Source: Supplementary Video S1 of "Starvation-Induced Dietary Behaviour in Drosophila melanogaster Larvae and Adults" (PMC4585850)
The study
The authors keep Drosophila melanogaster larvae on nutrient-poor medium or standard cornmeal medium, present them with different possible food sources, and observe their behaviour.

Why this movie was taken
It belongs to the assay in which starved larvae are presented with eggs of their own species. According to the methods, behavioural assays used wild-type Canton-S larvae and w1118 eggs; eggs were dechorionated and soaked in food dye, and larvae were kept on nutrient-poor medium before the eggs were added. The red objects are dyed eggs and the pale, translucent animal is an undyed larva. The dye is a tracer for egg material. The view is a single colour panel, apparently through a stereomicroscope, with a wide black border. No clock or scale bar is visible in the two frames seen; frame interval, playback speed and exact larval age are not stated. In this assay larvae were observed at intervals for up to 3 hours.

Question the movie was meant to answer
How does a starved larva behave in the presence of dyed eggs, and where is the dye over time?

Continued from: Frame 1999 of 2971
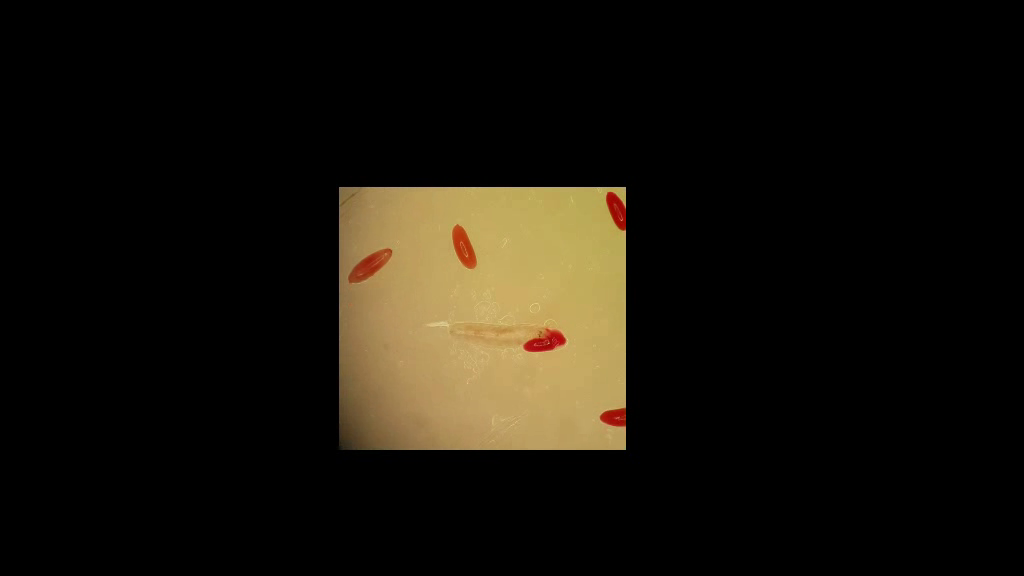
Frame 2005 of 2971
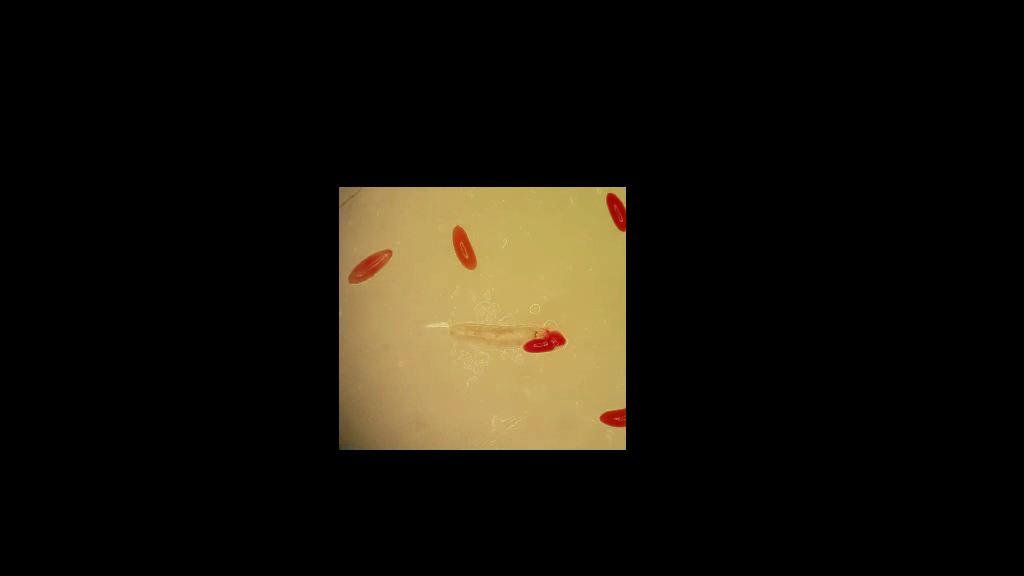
The larva completes the return half of its stroke: the cephalopharyngeal skeleton retracts from the egg while the tail and trunk stay anchored. The crease across the dyed mass deepens again as it withdraws, so the egg folds and refolds within a few frames. Mouth hooks still gripping the slack vitelline membrane could drag it inward, or sucking could draw yolk away from the fold; the frames cannot separate these. Because the crease last closed while the skeleton was also drawn back, skeleton position alone does not set the fold.

Retraction leaves a pale pink zone in front of the dark mouthparts, between them and the dyed mass. This is probably yolk smeared over, or seen through, the translucent head tip, which keeps a breach likely. No dyed stream extends behind the mouthparts. The faint reddish streak in the trunk stays in place, and its slight paling accompanies the brightening field, so it gives no evidence of new gut transport.

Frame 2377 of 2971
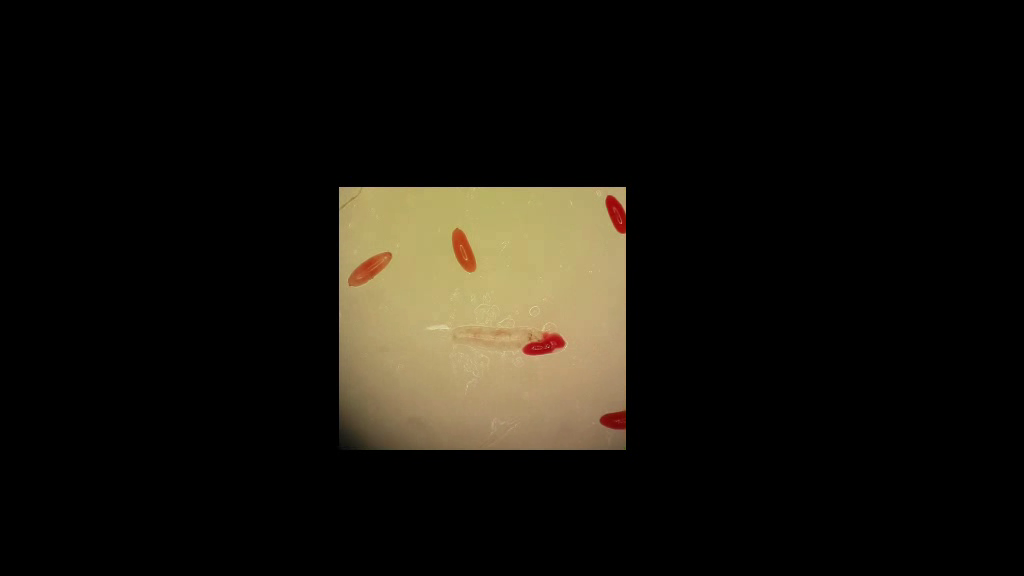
The larva keeps working at the same notch, with strokes slowing slightly to about one every 24 frames, and its gut moves back and forth more than it carries contents one way. The reddish-brown patch is absent from the trunk's lower edge at first, appears there at about frame 2086, leaves at about 2176, returns at about 2271 and is gone again from about 2341. Each time it leaves, a coloured stretch appears on the body axis, and a thin line joins the two places during the change. A midgut fold is therefore probably swinging or being squeezed between the two positions by gut contractions; a roll of the whole body is less likely, because the head and tail hold their places.

At the end, the cephalopharyngeal skeleton is drawn further back and the tail lies slightly closer to the egg, suggesting a small contraction of the trunk. The egg's crease is shallower but its bulk is little changed. Pink material still borders the head, so slow feeding at a breach remains plausible; no dyed stream enters the trunk to prove swallowing.

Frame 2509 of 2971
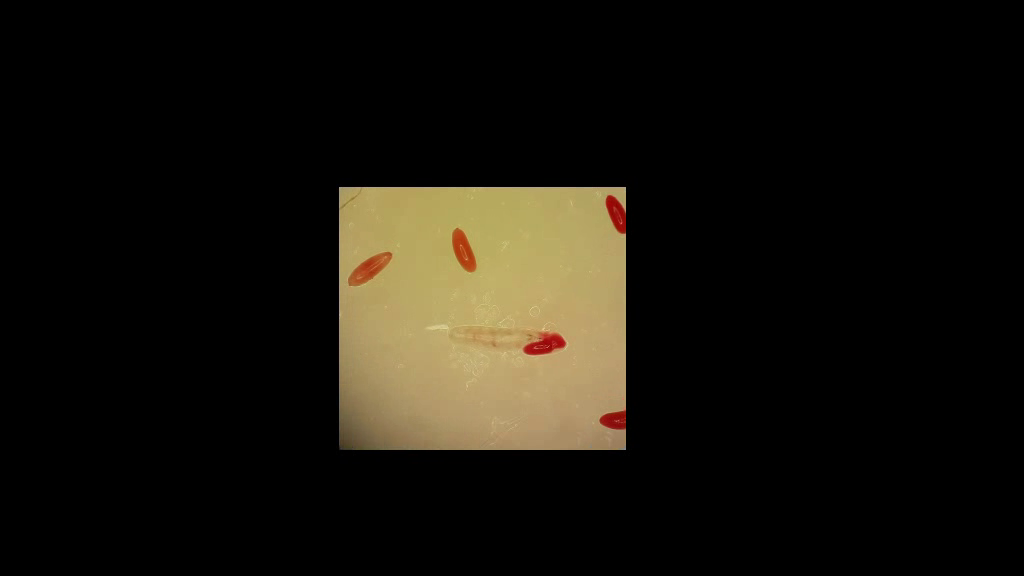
The larva partly withdraws its head from the notch and then works there with shallower strokes. The cephalopharyngeal skeleton pulls back between about frames 2370 and 2400 by about a quarter of an egg length, further than any earlier stroke, and then regains only part of that distance. Its tail settles back, away from the egg, so the slight contraction of the trunk relaxes. Because the head stays at the egg, this is a change of grip or position and not a departure.

Around the head, the pale pink zone gives way to more strongly dyed material that partly covers the head tip and fills the egg's crease. Yolk is probably being squeezed or drawn out around the mouth through a breach, although the slack egg could also be refilling the space the head left; no tear is visible and the egg's bulk is little changed.

The reddish-brown patch returns to the trunk's lower edge at about frame 2461, then ends smaller and slightly nearer the tail. Its repeated return supports a gut fold shifting or being squeezed, with no net transport shown. Coloured stretches persist along the axis, but no dyed stream connects them to the mouth, so swallowing is plausible, not proven.

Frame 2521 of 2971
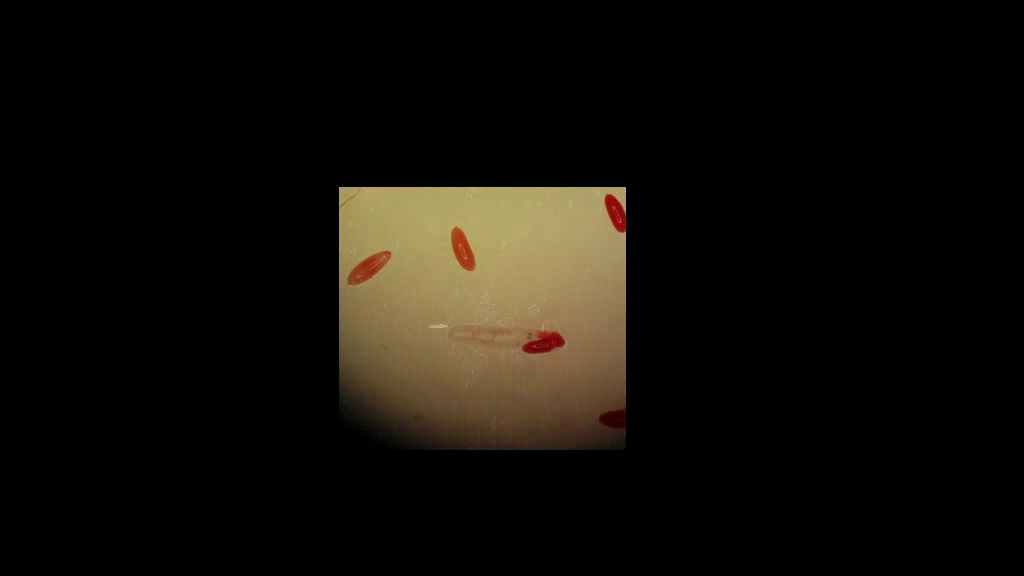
The larva keeps its hold on the notch without a new feeding step, while its gut fold swings inward again. The cephalopharyngeal skeleton stays in nearly the same place relative to the egg, the tail remains anchored, and strongly dyed material still partly covers the head tip and fills the crease. That dyed cover has outlasted a single stroke here, which slightly favours yolk held around the mouth over momentary folding, but no tear is visible and the egg's bulk is unchanged.

The reddish-brown patch on the trunk's lower edge narrows to a thin pinkish line running toward the body axis while the light is still normal, and is gone as shading spreads across the larva. The shading lowers contrast, but the narrowing came first, so the patch's loss is a real shift of a gut fold and not just lighting. No dyed stream passes behind the mouthparts, so swallowing remains unproven.

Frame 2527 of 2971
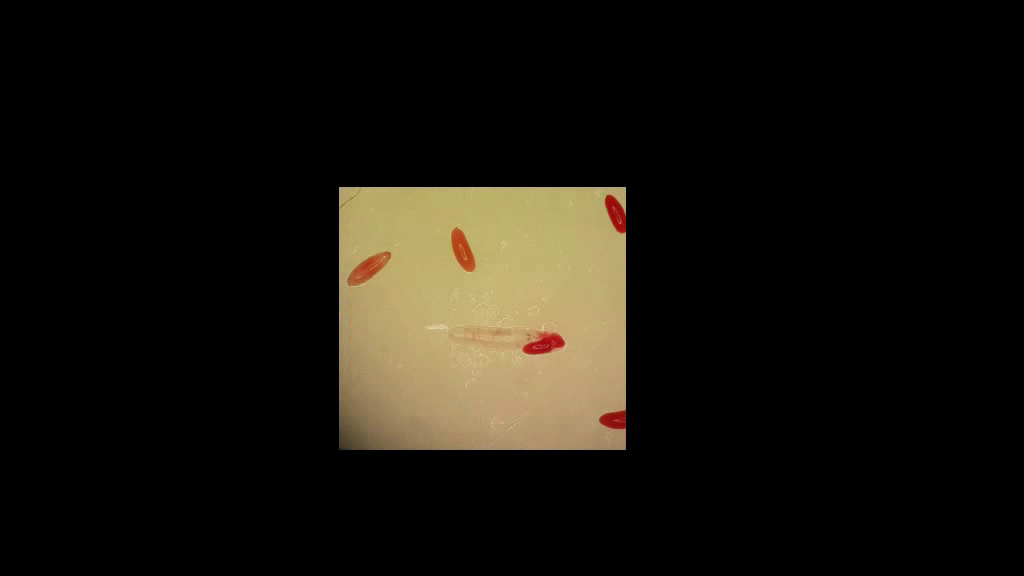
The larva stays at the same notch with no new feeding step. The cephalopharyngeal skeleton lies perhaps slightly further back, well within its earlier strokes, while the tail and trunk stay anchored. Strongly dyed material still overlaps the head tip, with a pale pink margin beside the mouthparts, and the egg keeps its crease and bulk. Yolk held around the mouth at a breach remains the likely reading, but no tear is visible.

The returning light confirms the gut reading. Brownish-pink stretches along the body axis are clear, including one in front of the rear streak, while the distinct patch on the trunk's lower edge has not come back. So the fold did swing to the axis during the shading. The coloured stretches are real contents or gut tissue, but no dyed stream passes behind the mouthparts, so swallowing remains unproven.

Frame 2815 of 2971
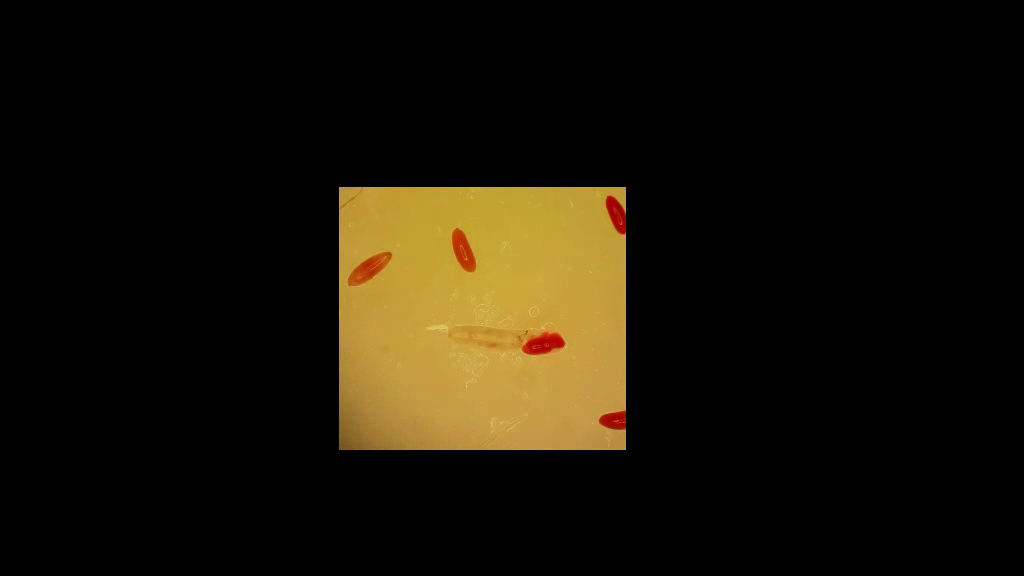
The larva reaches into the notch once more, then draws its head back and almost stops stroking before swinging the head outward. The cephalopharyngeal skeleton is furthest forward at about frame 2570, retracts by about a quarter of an egg length by about 2640, and then makes only very small movements until about 2760. By the end it is further back still, with its dark elements spread apart beside the dyed flank, probably as the head turns or rolls, while the tail stays anchored. As the head withdraws, the crease fills and the dyed mass looks broader and fuller, again showing a soft egg that refolds reversibly. A clear margin outlines its far end, so the yolk probably does not fill its vitelline membrane, though how much was lost or swallowed cannot be read from this.

The reddish-brown patch returns to the trunk's lower edge at about frame 2626 and then persists, alongside the streak in the rear trunk. It reappears before the warmest light, which favours a gut fold moving back into view over lighting alone. Neither stretch visibly advances, and no dyed stream passes behind the mouthparts, so attempted feeding is well supported but swallowing is not.

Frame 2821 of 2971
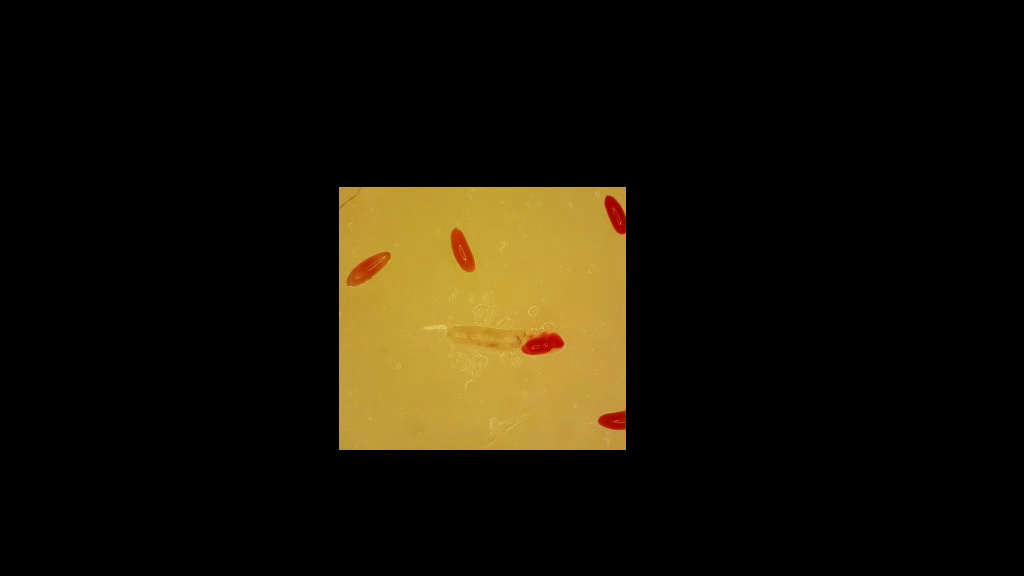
The larva stays at the notch and makes only a small adjustment of its head, with no new feeding step. The dark elements of the cephalopharyngeal skeleton remain separated, but the one nearer the trunk now looks darker and more compact and lies slightly closer to the egg's flank. The head has probably rolled or swung partly back after its outward turn, a change within its earlier stroke range. Tail and egg keep their spacing as the whole scene shifts together, so the body is still anchored.

The egg keeps its fuller outline and the clear margin around its dyed mass, so the fold does not reopen with this small head movement. Pink material still lies between the head and the egg, consistent with yolk at a breach.

The reddish-brown patch on the trunk's lower edge and the streak in the rear trunk both persist as the shading clears, which supports real gut contents or tissue. Neither advances and no dyed stream leaves the mouthparts, so swallowing remains unproven.

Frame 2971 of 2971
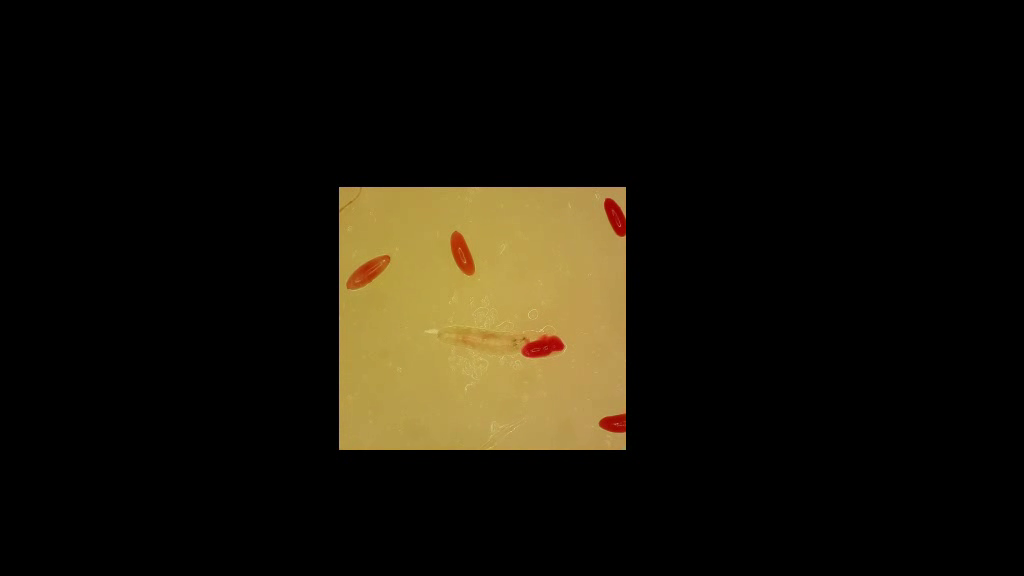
The larva ends the movie still working at the same egg: it resumes clear strokes and its trunk lengthens. The cephalopharyngeal skeleton again protracts and retracts, about once every 19 frames, around a nearly unchanged position at the near side of the dyed flank. The tail extends backward away from the egg by about a tenth of body length, mostly between frames 2860 and 2915, and stays there. Relaxing trunk muscles probably let the body stretch out, so this is a change of posture and not withdrawal.

The lower-edge patch vanishes at about frame 2871, as the tail starts to move and in light much like that before, and a coloured stretch appears on the body axis, ending as a longer pinkish streak reaching further toward the head. A gut fold has probably swung or straightened as in earlier exchanges, this time with the body lengthening, though a body roll would look similar.

The attacked egg keeps its length and dye, with a blurred pink fringe beside the head, consistent with seeping yolk. The movie shows persistent attempted feeding and probably a breach; pink gut contents make some ingestion plausible, but no dye is seen passing from mouth to gut.

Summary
A hungry larva feeds by protracting and retracting its cephalopharyngeal skeleton, scraping with the mouth hooks and pumping food into the gut. This larva worked at one site on one egg for all 2971 frames, with roughly one stroke every 16 frames at first and one every 20 to 24 later. If the file plays near ordinary video speed, that would be one to two strokes a second and about two minutes of feeding; the real frame rate is not stated. It stepped closer at frames 450 to 475, held almost still in the notch at about 705 to 790, and swung its head out and back at about 890 to 1000. It then stroked steadily until about 2370, partly withdrew its head in steps between 2370 and 2800 with a second near-pause at 2630 to 2760, and resumed clear strokes at the end. Its trunk lengthened by about a tenth at 2860 to 2915 while the head hardly moved. The egg was already dented at frame 1. The egg folded and refolded, showing a soft, slack egg, yet its length hardly changed.

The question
The movie answers this partly. The behavioural half is clear for this one animal: it stays with a conspecific egg and repeatedly works its mouthparts against it, and no other egg is visited. The dye is at first almost confined to the egg, then also borders the head. The trunk is nearly undyed until about frame 400. Pink-brown stretches then grow, and not only because the light warms: measured against an untouched dyed egg in the same frames, by about frames 2340 to 2510 the tint rises about 1.6-fold in the rear trunk and about two- to threefold in a mobile stretch of gut further forward. Swallowing is therefore likely. It is not proven, because no dyed stream links mouth to gut, some brown colour was there early, camera response may vary, and no larva without dyed eggs is shown.

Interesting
1. The attacked egg was dented before the first frame, while the intact eggs in view were ignored. In other work, larvae ate pricked or leaking eggs but not sound dechorionated ones; injured eggs drew no crowd from a distance and were eaten when met by chance, and leaking contents acted as a taste cue (PMC6328083). This larva may likewise have met a leaking egg, or dented it earlier itself; the movie starts too late to tell. Film the approach from the start with sound, pricked and wax-stripped dyed eggs.

2. The egg kept its length and most of its dye despite sustained attack. The larva may take small sips through a narrow breach, or lick up yolk seeping through a damaged membrane, with yolk viscosity or pharyngeal pumping limiting intake. Slow uptake is fairly well supported; its cause is a guess. Measure gut dye over time, and image eggs with a labelled vitelline membrane to find the hole.

3. A coloured stretch of gut swung between the trunk's lower edge and the body axis about nine times while the trunk stayed nearly still. As it left one place it appeared at the other, sometimes joined by a thin line in between, so lighting does not explain it. A midgut fold probably shifts as gut muscle contracts, perhaps mixing food. Confidence in the movement is high, in its cause low to moderate. Film larvae with fluorescent gut muscle and labelled food, and compare gut movement with head strokes.

